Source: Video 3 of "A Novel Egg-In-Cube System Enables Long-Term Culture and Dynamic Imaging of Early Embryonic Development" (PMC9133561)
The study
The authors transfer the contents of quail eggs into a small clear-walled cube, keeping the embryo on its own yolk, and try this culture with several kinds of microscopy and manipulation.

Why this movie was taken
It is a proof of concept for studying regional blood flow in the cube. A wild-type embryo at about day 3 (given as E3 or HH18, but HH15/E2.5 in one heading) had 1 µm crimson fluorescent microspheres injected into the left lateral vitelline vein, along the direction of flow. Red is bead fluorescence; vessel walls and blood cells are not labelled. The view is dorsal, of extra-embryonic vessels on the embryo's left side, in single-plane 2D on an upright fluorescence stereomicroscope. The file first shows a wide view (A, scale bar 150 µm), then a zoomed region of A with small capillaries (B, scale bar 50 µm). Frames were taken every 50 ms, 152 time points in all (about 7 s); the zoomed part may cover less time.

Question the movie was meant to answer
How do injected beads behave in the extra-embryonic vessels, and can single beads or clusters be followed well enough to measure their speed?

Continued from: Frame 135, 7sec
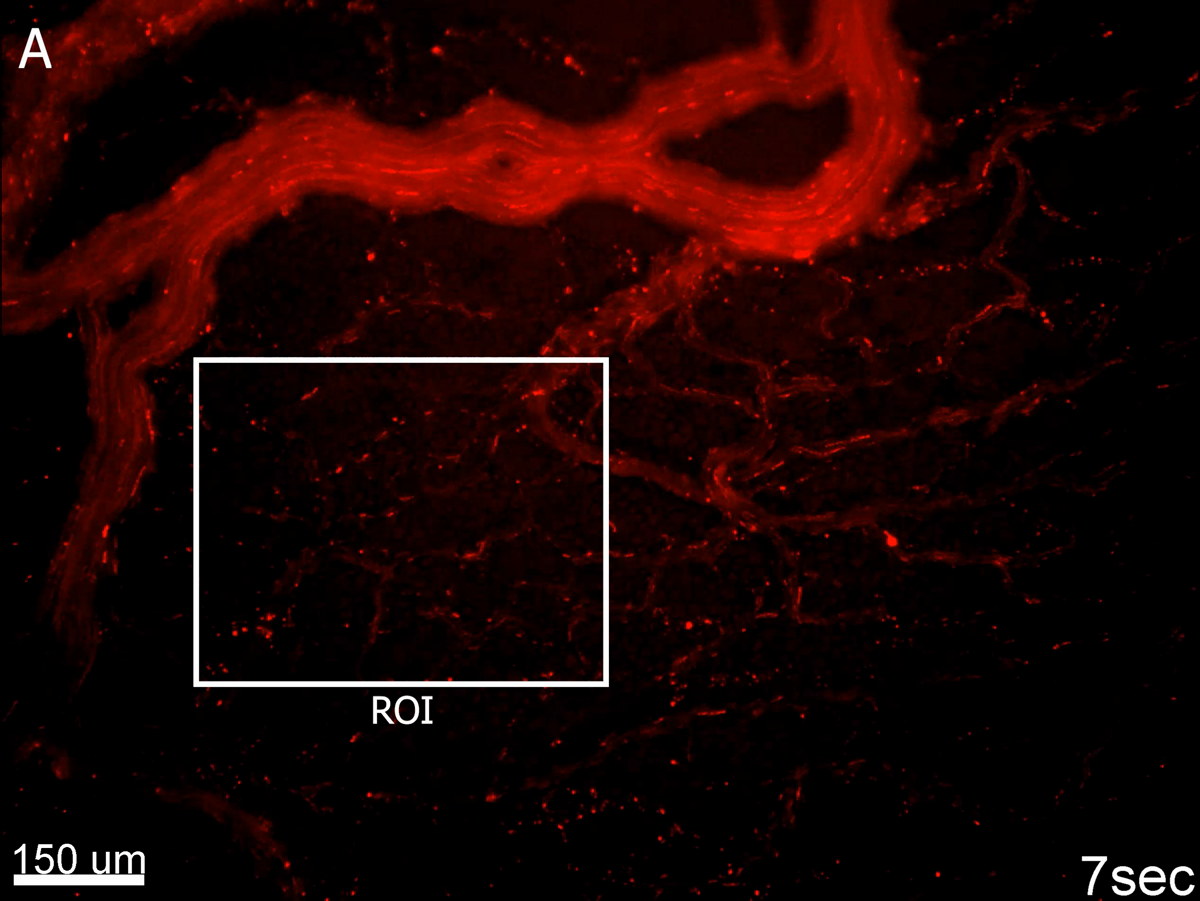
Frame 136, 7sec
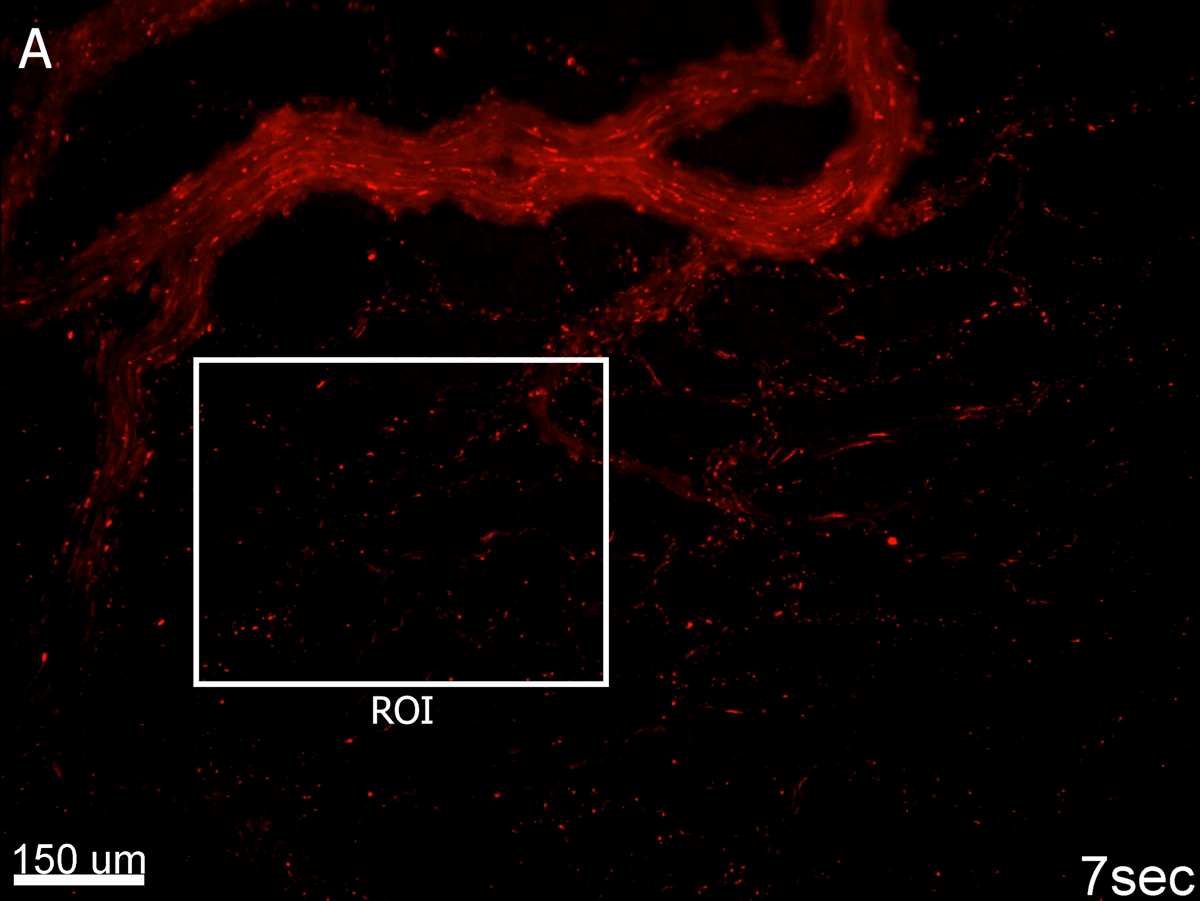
Blood flow through the plexus looks uneven from one capillary to the next. Two capillaries converging on the loop's far corner still leave short streaks while close neighbours show only dots. Because these beads share one exposure, the difference probably reflects faster flow in some channels, as expected when a remodelling network splits blood unequally. The loop's outer arm instead stays a smooth band with few distinct beads, perhaps because it carries many beads slightly out of focus.

Trunk beads shorten to dashes and dots as tissue glow nearly vanishes, so this is not good evidence of slower blood or closed capillaries. The short appearance does separate beads well, which helps tracking.

Inside the boxed bed, a small group of spots near its outer corner stays in place, as do the brightest arrested spot and others in the outer plexus. These are probably beads stuck or taken up by cells. The large island hardly shifts and the smaller one is partly veiled, without sign of tissue loss.

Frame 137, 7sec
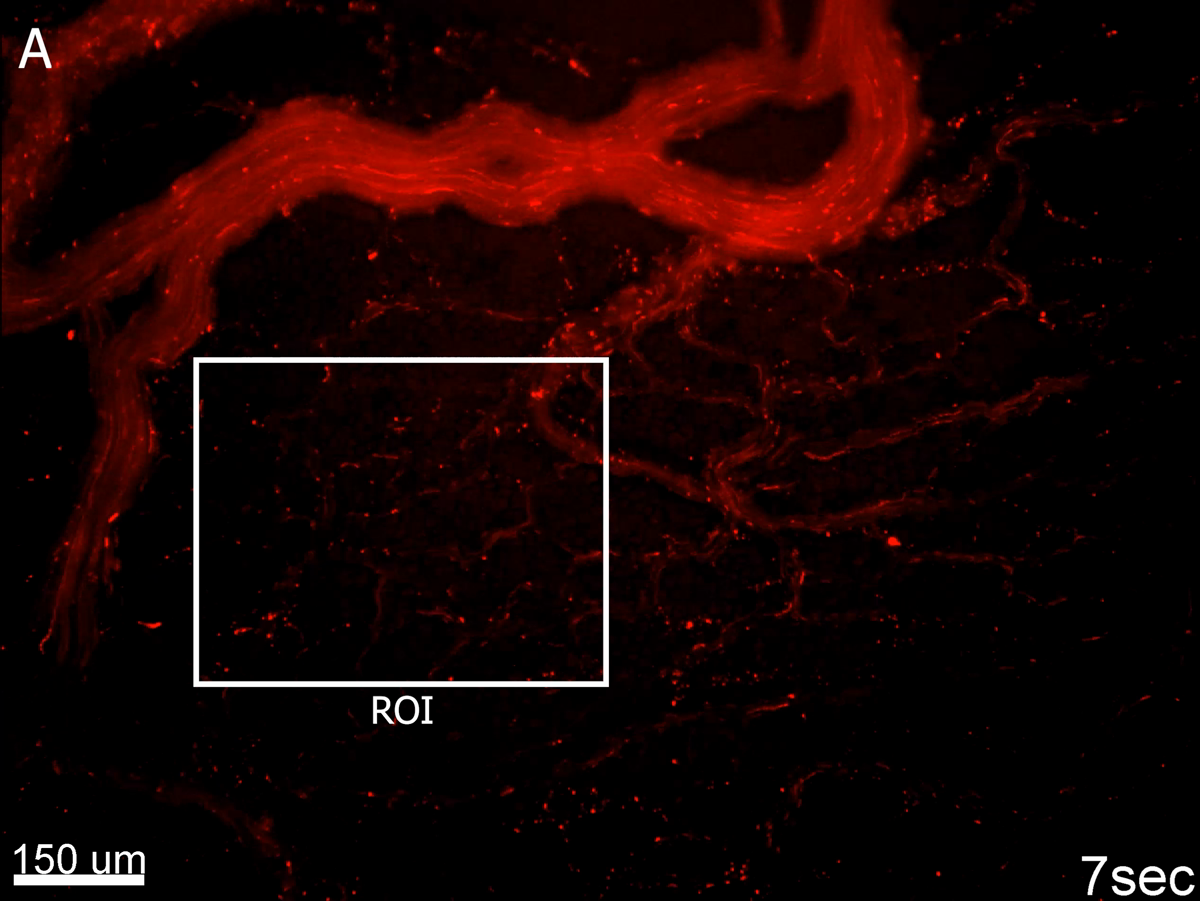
Blood is still moving through most of the fine network, and this frame helps separate channels by speed. Capillaries that held dots, including those between the oblique branch and the loop and the winding one in the boxed bed, now appear as thin continuous paths. Tissue glow rises at the same time, so longer effective exposure probably drew moving beads into lines; the capillaries need not have opened or sped up. The brightest arrested spot stays compact and in place, so general motion blur is unlikely.

The oblique branch still holds many dots and short dashes while trunk beads leave long streaks, strengthening the case for slower blood there, probably because it is wide relative to the flow it carries.

A bright cluster where that branch meets the loop's outer arm hardly moves despite nearby flow. It is probably stuck, although one bead replacing another is possible. The small island is distinct again, so its veiling was not tissue loss.

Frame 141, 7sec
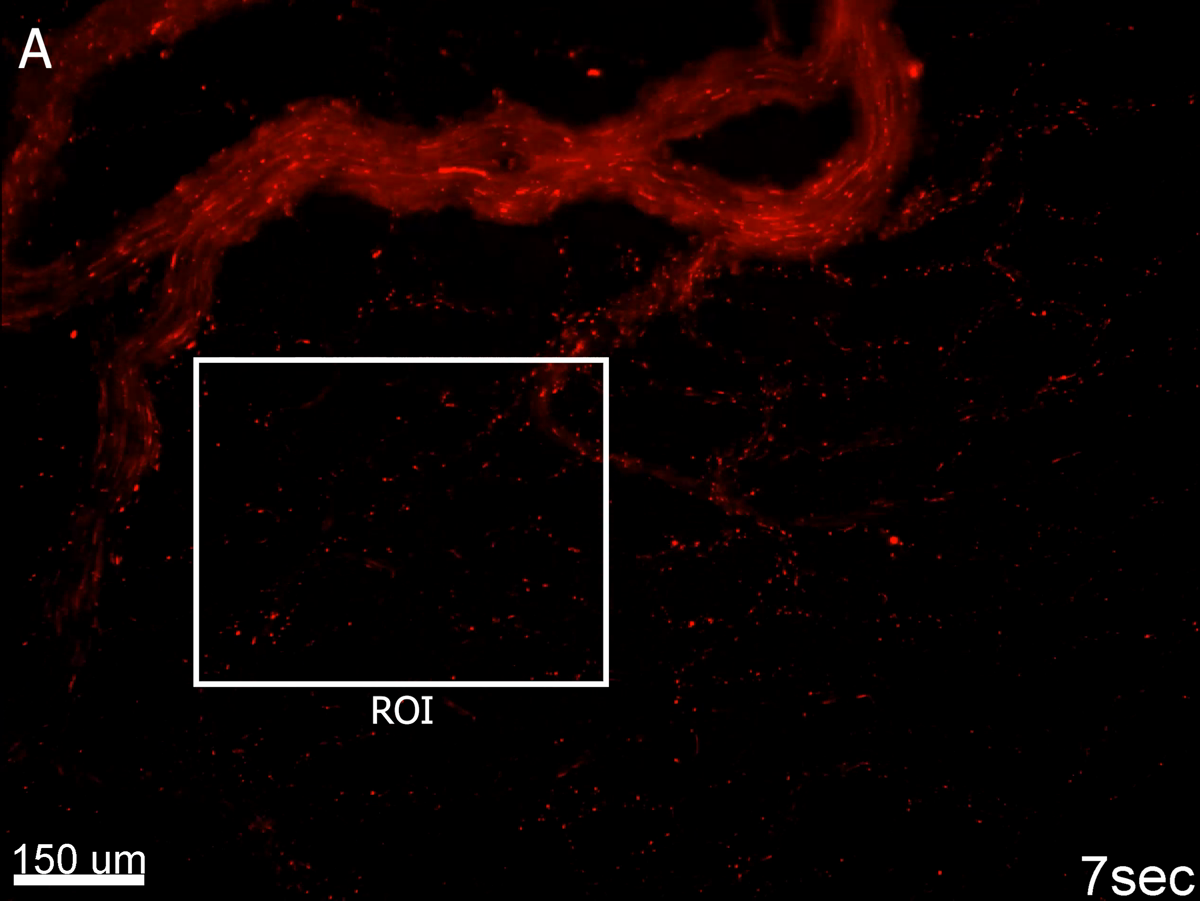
Blood in the oblique branch is not uniformly slow, which refines my earlier reading. Through most of this interval, beads leave long parallel streaks along the flank where fine capillaries join near the trunk, while farther from the trunk many remain dots in the same frames. Flow probably speeds up near the junction as each joining capillary adds blood, and the streams run side by side without mixing, as expected of laminar flow. This agrees with the drainage toward the trunk already followed along this branch.

At the end, beads shorten to dots almost everywhere as tissue glow vanishes, so exposure again explains the change better than a flow stop. One roughly 60 µm streak beside the small island stands out among short trunk dashes; sharing their exposure, it is more likely an elongated bead clump than a much faster bead.

The brightest arrested spot stays put. The cluster at the loop junction persists briefly, then breaks into fainter dots, weakening my claim that it was stuck.

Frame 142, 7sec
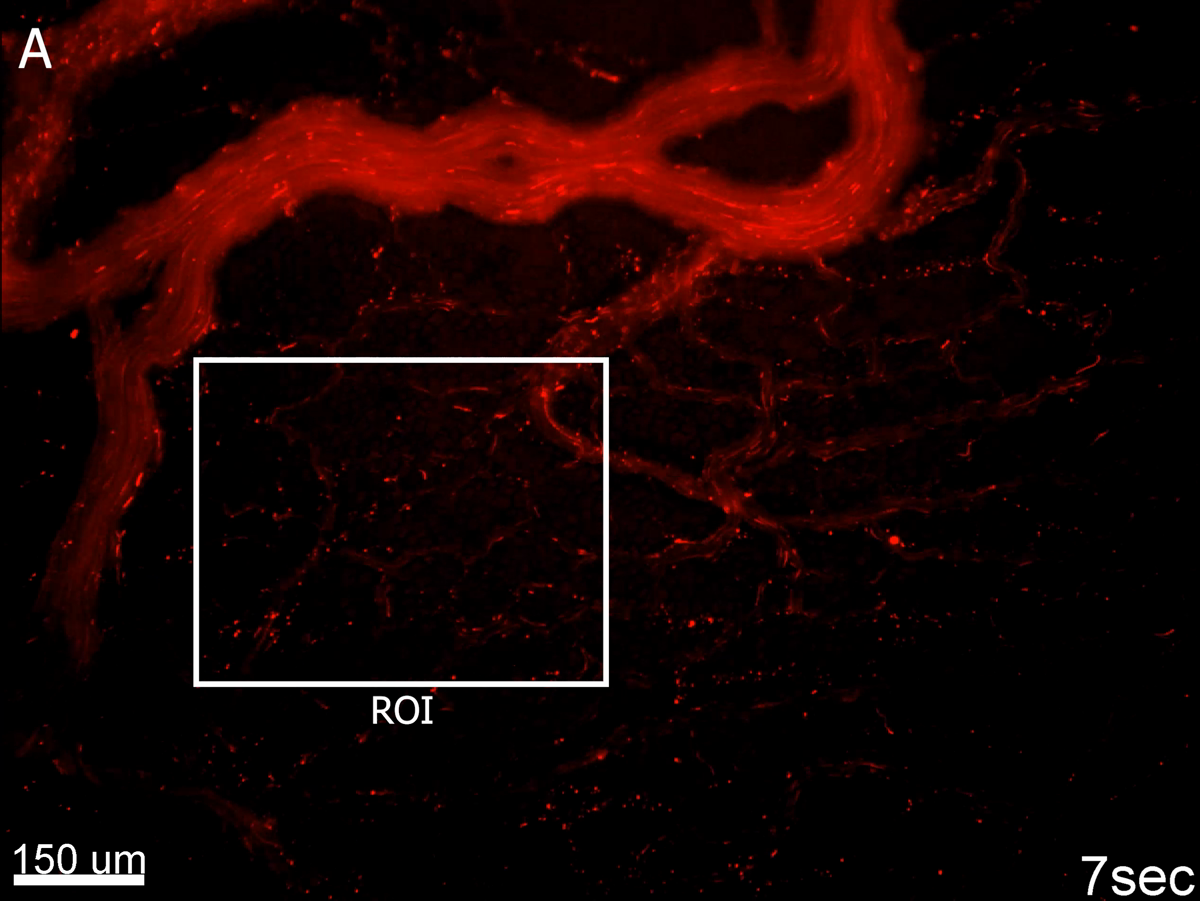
The plexus is still perfused as a connected network, and the boxed bed is clearly part of it. Dots from the last frame now join into thin winding paths that branch and meet within the box, and several fine vessels meet at the loop's far corner. Tissue glow has returned as well, so a longer effective exposure or better focus probably traced existing flow rather than capillaries opening. The side branch leaving the trunk beyond the box also fills into a smooth band, for the same likely reason.

The long streak beside the small island is gone, so it was probably a clump carried off by the blood rather than one stuck to the wall. The brightest arrested spot and both islands hold their places, so this remains a calm interval for measurement.

Between the vessels, the faint glow shows a cobbled texture, possibly yolk-laden endoderm cells, though nothing labels them. At the bend where the oblique branch meets the loop's outer arm, a bright streak now lines the start of that arm, so beads are probably being drawn into it; one frame does not show which way they go.

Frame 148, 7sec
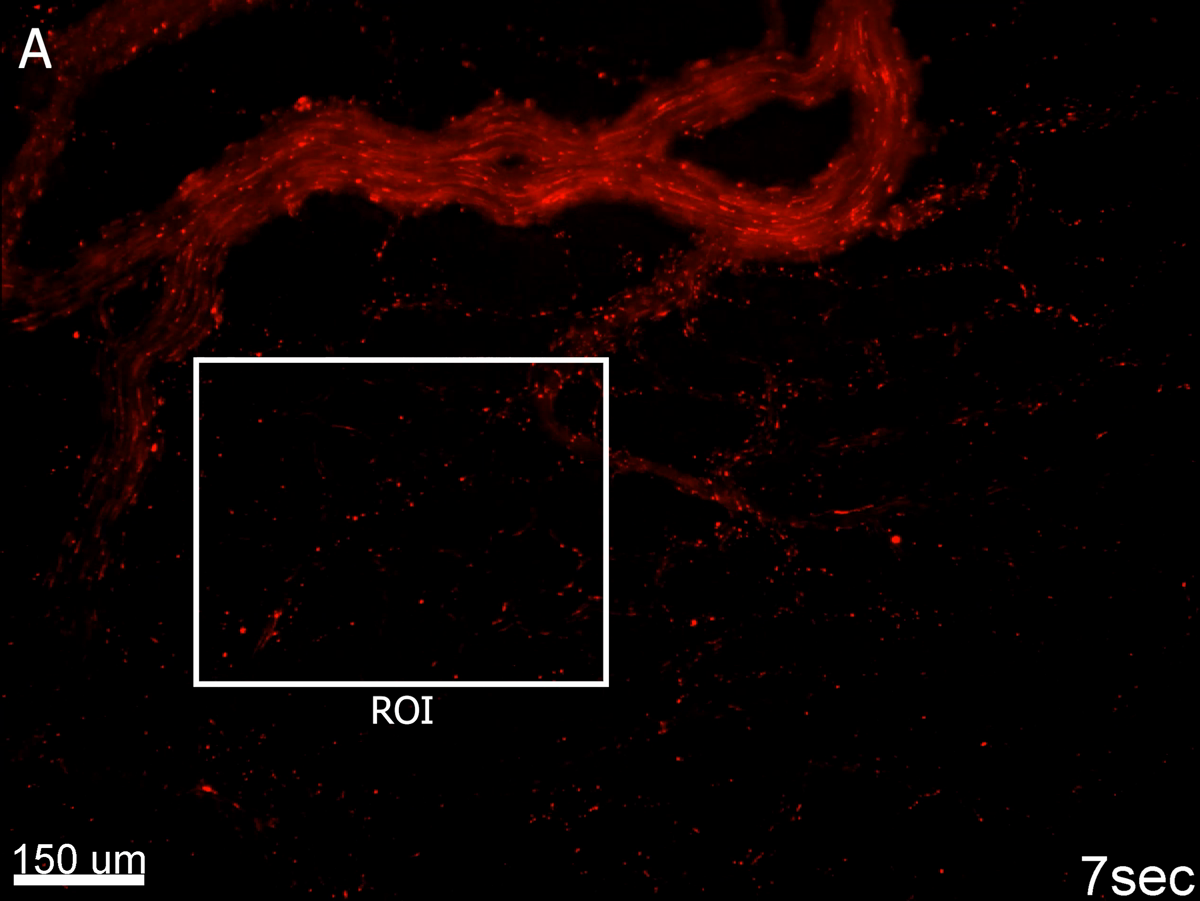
The loop's outer arm carries blood away from the oblique branch toward the loop's far corner. A bright group of beads starts along the arm's first stretch, lies farther along in each of the next three frames and reaches the corner, covering about 170 µm in 0.15 s, roughly 1.1 mm/s. With beads climbing the narrow arm from that corner, the loop works as a bypass: blood at the bend can run straight up the oblique branch or go round the loop and rejoin it nearer the trunk.

Trunk beads and capillary traces shorten, lengthen and shorten again within about 0.1 s. Chick hearts near this stage beat roughly one to two and a half times per second (PMC4019654, PMC3402486), so this swing is too quick for a pulse. Tissue glow follows it, again pointing to exposure.

Along the outer margin of the side branch beside the boxed bed, bright beads occupy nearly the same places throughout, while the streaks within the branch change from frame to frame. They are probably held against endothelium or creeping in the slow layer at the wall, though replacement by similar beads is possible. A small cluster just below the trunk also stays put, so it is probably arrested.

A bright clump appears on the trunk's opposite margin only at the end. Both islands and the brightest arrested spot barely move, leaving the tissue steady enough for tracking.

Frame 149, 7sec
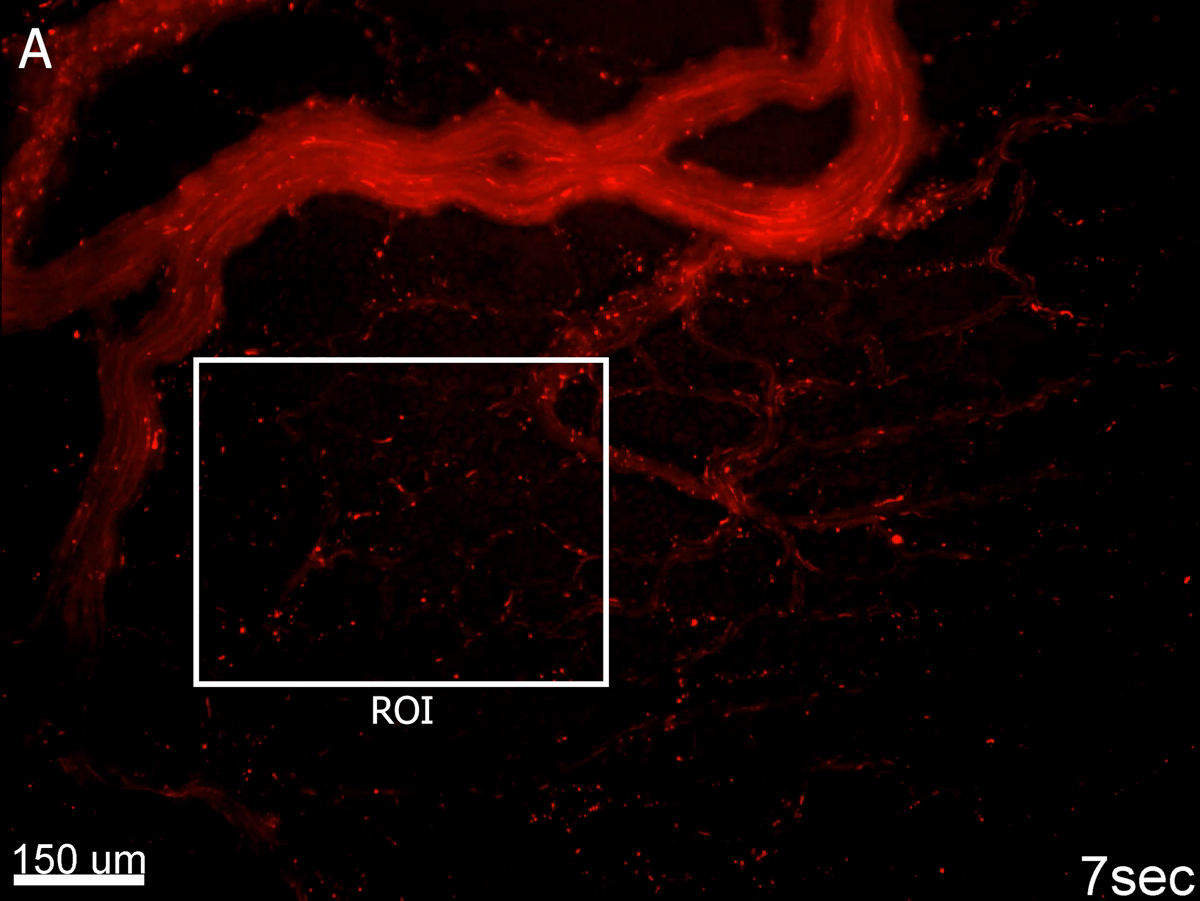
The plexus keeps draining through a branching network, and its wiring is now easier to read. Several fine vessels meet at the loop's far corner, and both arms of the loop join that corner to the oblique branch. The beads followed so far ran into the corner along the outer arm and out of it up the narrow arm, so the two arms act in series as a bypass beside the oblique branch, rather than both carrying blood away from the corner. Such parallel routes are typical of a plexus not yet pruned into a simple tree.

Tissue glow returns as dots join into lines, so the capillaries probably did not open or speed up. Under that same exposure, a row of beads just below the trunk's bend stays as separate dots while nearby capillaries become lines. Its blood is probably slower, or some beads are stuck.

In the outer plexus, the small group I called arrested now lies along a perfused band and is less distinct, weakening that claim. The brightest arrested spot and both islands hold their places.

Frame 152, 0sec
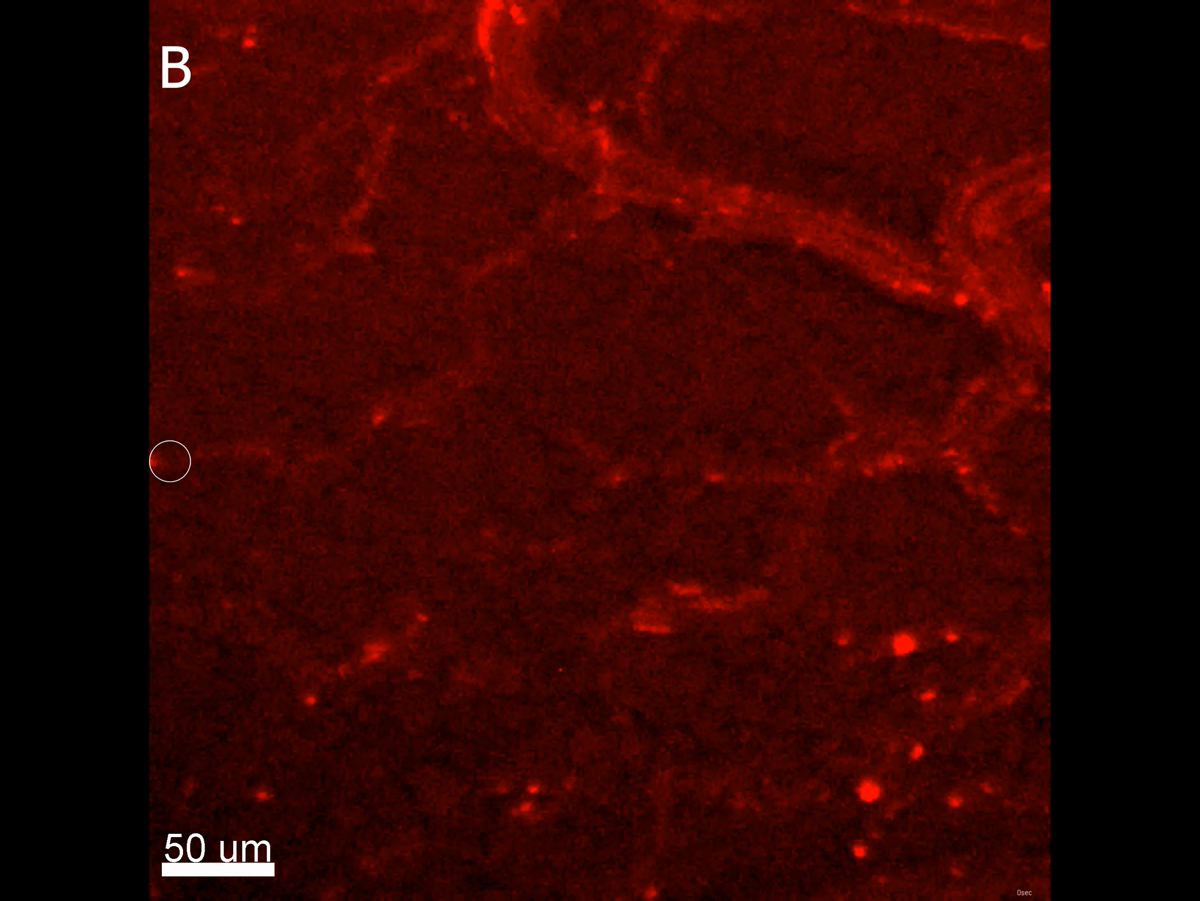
The close-up returns to an earlier moment rather than continuing in time: its beads match those seen about 2 s into the wide view, so the change of view and clock is not a change in the embryo. The capillary bed looks like a sparse mesh beside a wider vessel about 25 µm across, which is filled with beads and meets another vessel at a broad junction. These are the loop's outer arm and far corner, so the close-up covers an area shifted beyond the drawn box.

The authors circle a bead or cluster in a capillary at the edge of the field. Faint bead traces continue from there, with gaps, into the bed. This is the same bead followed through the bed in the wide view at 2-3 s, so it should travel toward the junction, although this single image gives neither direction nor speed.

Beads in the fine channels are few enough to follow singly. Several compact, very bright spots away from the wide vessel could be stuck clusters or beads taken up by cells; only their movement can tell.

